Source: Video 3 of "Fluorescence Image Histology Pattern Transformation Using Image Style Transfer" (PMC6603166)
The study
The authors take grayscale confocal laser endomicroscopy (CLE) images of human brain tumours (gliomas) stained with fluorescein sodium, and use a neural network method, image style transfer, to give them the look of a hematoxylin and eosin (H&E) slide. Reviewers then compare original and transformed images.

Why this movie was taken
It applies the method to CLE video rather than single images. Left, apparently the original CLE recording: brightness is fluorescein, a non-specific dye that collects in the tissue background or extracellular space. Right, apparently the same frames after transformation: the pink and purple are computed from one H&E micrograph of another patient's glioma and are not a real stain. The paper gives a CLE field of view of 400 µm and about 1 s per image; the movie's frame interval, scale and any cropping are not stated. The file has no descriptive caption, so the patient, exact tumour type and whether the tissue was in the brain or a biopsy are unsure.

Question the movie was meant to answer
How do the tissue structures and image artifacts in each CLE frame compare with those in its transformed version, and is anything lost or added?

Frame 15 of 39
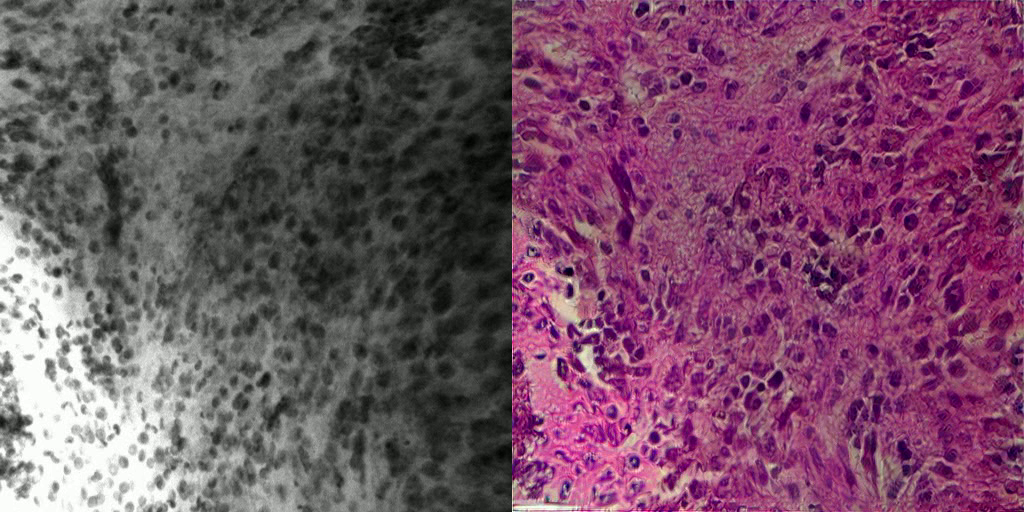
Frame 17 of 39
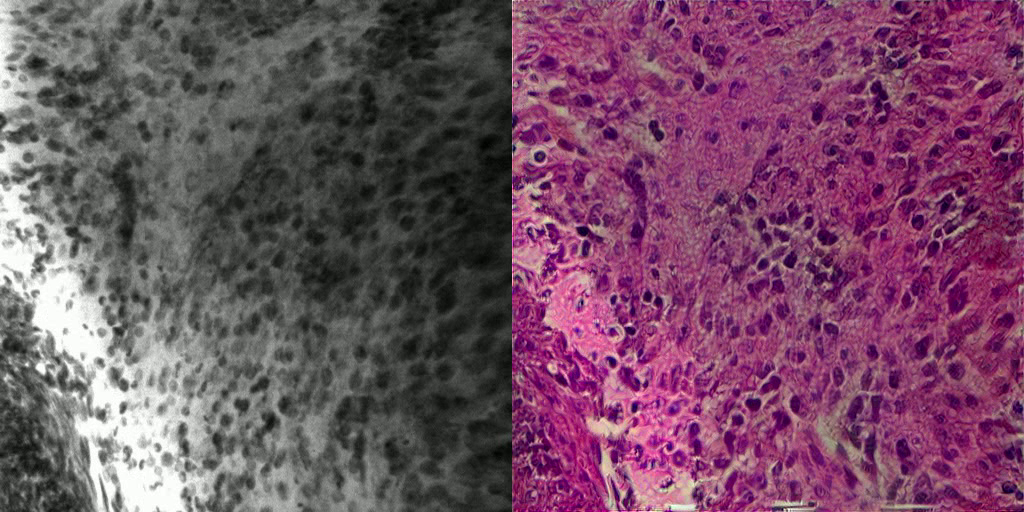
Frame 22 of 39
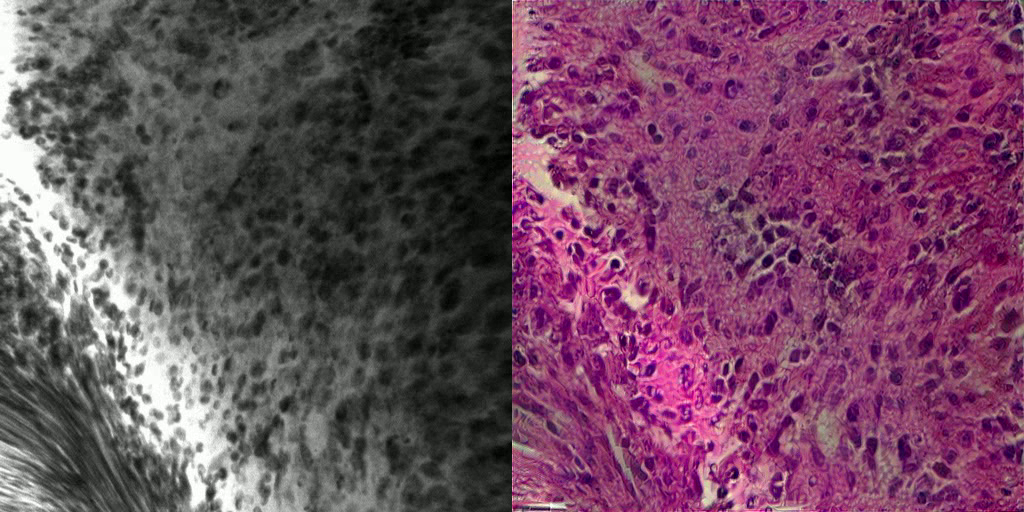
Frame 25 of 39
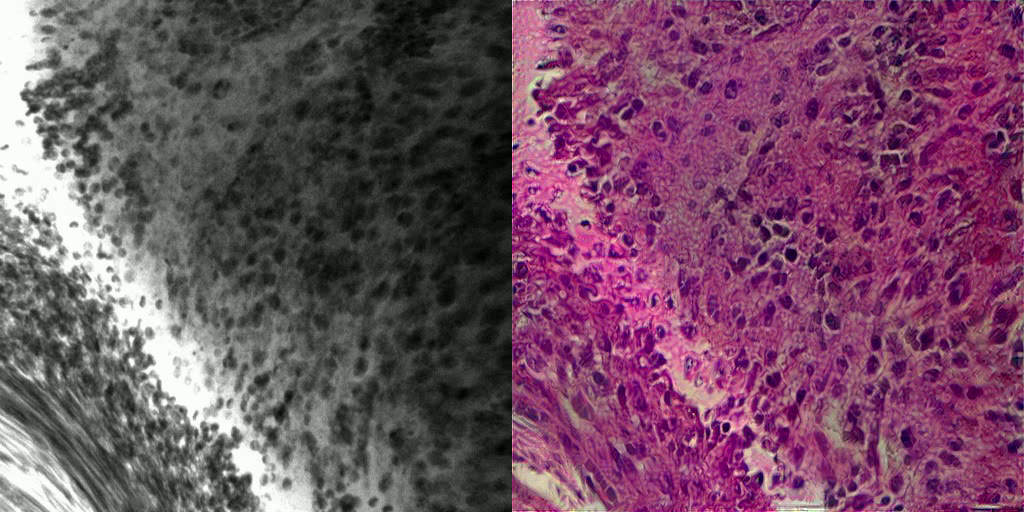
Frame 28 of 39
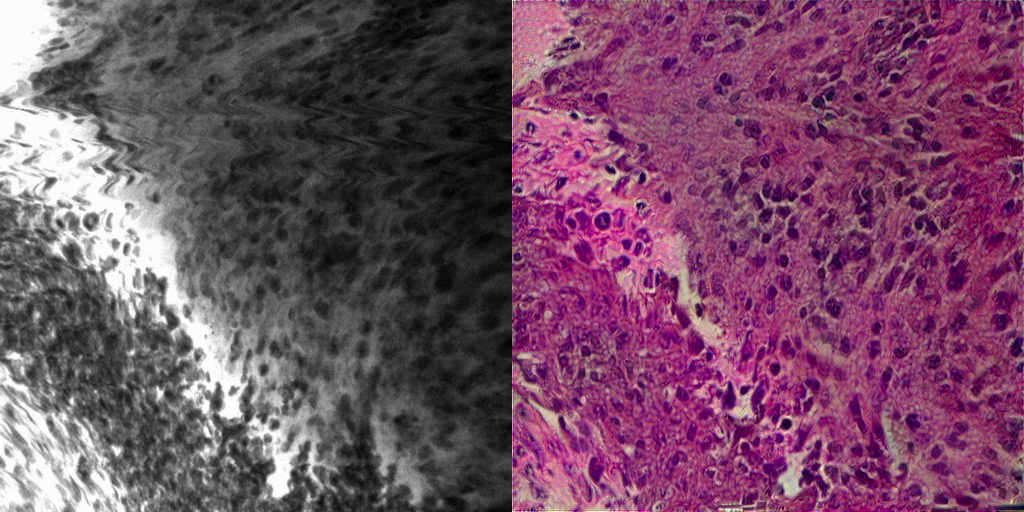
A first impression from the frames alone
Tumour surface gives way to dye-rich fluid while the deep tumour keeps its arrangement. Seen: fluid replaces visible tissue step by step. The dark strand, well inside tissue at frame 12, is gone by frame 28. The fringe of dark cells along the upper margin (frames 23-27) is mostly replaced by loose cells after the jolt, while deep cells keep their relative positions. Sideways sliding of the probe would carry deep cells along too. Inference: surface cells are washed off, compressed aside or dissected by fluid, which would mean the examination changes the tissue it is meant to diagnose. A focal change at a sloping surface remains a real rival.

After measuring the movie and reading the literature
Tumour edge beside blood narrows; wash-off not shown
In one live-microscope recording of a brain tumour, the rim of tissue next to moving, dye-filled fluid (probably blood) narrows to about 60% of its width while deeper tissue hardly changes shape, and a dark strand fades where it lies; whether any tumour cells are lost could not be tested.

What cannot be tested comes first: there is no depth stack, contact force or rinse sample, so neither cause nor true cell loss can be settled, and my count test went mostly against simple crowding. All results concern one margin in one movie.

The first reader saw fluid replace visible tumour while deep cells kept their arrangement. Deep tissue is indeed almost rigid (109 patches, det 0.97), and the bright front advances. The margin is not merely covered: 52 patches followed from frame 12 to 27 show it narrowing to 0.62, gradually and before the jolt at frames 28-29. Along row 190, patches near the fluid moved 52 px and those 160 px deeper moved 7. A null chain kept 0 of 552 patches, the real one 356. Rigid sliding cannot do this.

The dark strand is not seen to leave. In a mask moving with its neighbours its brightness relative to the surround rises from about 0.5 to 0.79 over frames 22-27, and its pattern is lost, while its place is not saturated by fluid. This is fading in place, the outcome the first reader named as refuting. Fine contrast is unchanged, so the image as a whole is not defocused.

Cell counts do not give a clean answer. In 6 margin blocks visible cells fall from 33 to 25 as area falls by 36%; density rises little more than in 20 deep blocks (34.4 to 41.0 against 33.8 to 38.0), and only 2 of 6 margin blocks keep their count. Crowding is therefore not shown. Squeezed tissue that bulges out of the optical section would look like this; so would a rolling edge or some loss.

The front also outruns the tissue in frames 22-25, as spreading glare or changed depth would. The upper fringe persists as a smaller clump, but frames 27-30 at the outer margin cannot be matched.

Neither other movie repeats it: Video 1 shows no similar narrowing where it can be tracked, Video 2 cannot be tracked. The source paper treats blood and motion as artifacts and does not mention deformation. PMC6616132 already describes, in mouse glioma, squeezing under the lens and border cells carried in oozing blood. What is left as new is a number for one human margin. Seen: narrowing and fading. Inferred: squeezing, and that the fluid is blood. Untested: cause and loss.

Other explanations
1) Focal change alone: explains strand fading, fewer cells and the front outrunning tissue; fine contrast is unchanged, which excludes overall blur but not a different depth in focus; it does not carry recognisable patches up to 52 px relative to deep ones. As sole cause about 10%.
2) Rolling or tilting of the tissue edge: also fits narrowing with fading and unchanged density. A pure tilt giving 0.62 needs about 52 degrees, which should take the strip out of focus, yet fine contrast holds; a mixed roll stays possible. About 15%.
3) Real loss (washing off or dissection): visible cells in 6 margin blocks fall 33 to 25 and only 2 of 6 keep their count, which would fit; but no cell was followed into the fluid, the strand fades in place and the clump persists. Frames 28-30 at x<160 are untrackable. About 15-20% that some loss occurs, alone or with squeezing.
4) Rigid probe sliding or fixed optical distortion as sole cause: <3% (52 against about 8 px).
5) Gain or saturation: front position is partly a glare measure; cannot create relative motion.

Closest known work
Nearest: PMC6616132 (opened), Barrow group's mouse-glioma CLE study: 'tumor cell movements seen with tissue squeezing under the CLE lens', tumour cells pushing each other, 'captivated by the stream of oozing blood', flowing independently of the tumour core especially at the border of the brain slice. Same: squeezing, blood stream, loose border against core. Differs: mouse, qualitative. New here: a strain value for one human glioma margin and a strand shown to fade in place; no cell seen carried off.
PMC6043805 (opened): hand motion, uneven surfaces, bleeding as causes of non-diagnostic frames.
PMC12116572 (opened): motion and clumped red cells in 50 patients.
PMC3404071 (opened): erythrocytes flowing into interstitial space in rat glioma.
PMC9451600 (opened): none of the searched words. PMC9574261 (opened): only erythrocyte contamination.

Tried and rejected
Crowding claim: suggested by one small block, not upheld in 6 blocks at three thresholds; dropped. Darkest-pixel strand measure: can pick up neighbouring cells and an added veil; replaced by the moving mask with ring, which still shows fading. Fixed-threshold tracking of the upper clump jumps between objects; not used. Dark-area strand segmentation merges with neighbours after frame 23. Counts of overtaken patches: too few, and the single-step tracker passes 0.31-0.39 by chance (0.74-0.93 true) and a 3-step null keeps 39 of 552, so short-window displacements are weaker evidence than the 15-step chains. Tracker without a backward check drifted in fluid. Frames 1-4 are another field (jump at frame 5, mean difference 68.8). Cell size was not used because scale is unstated.

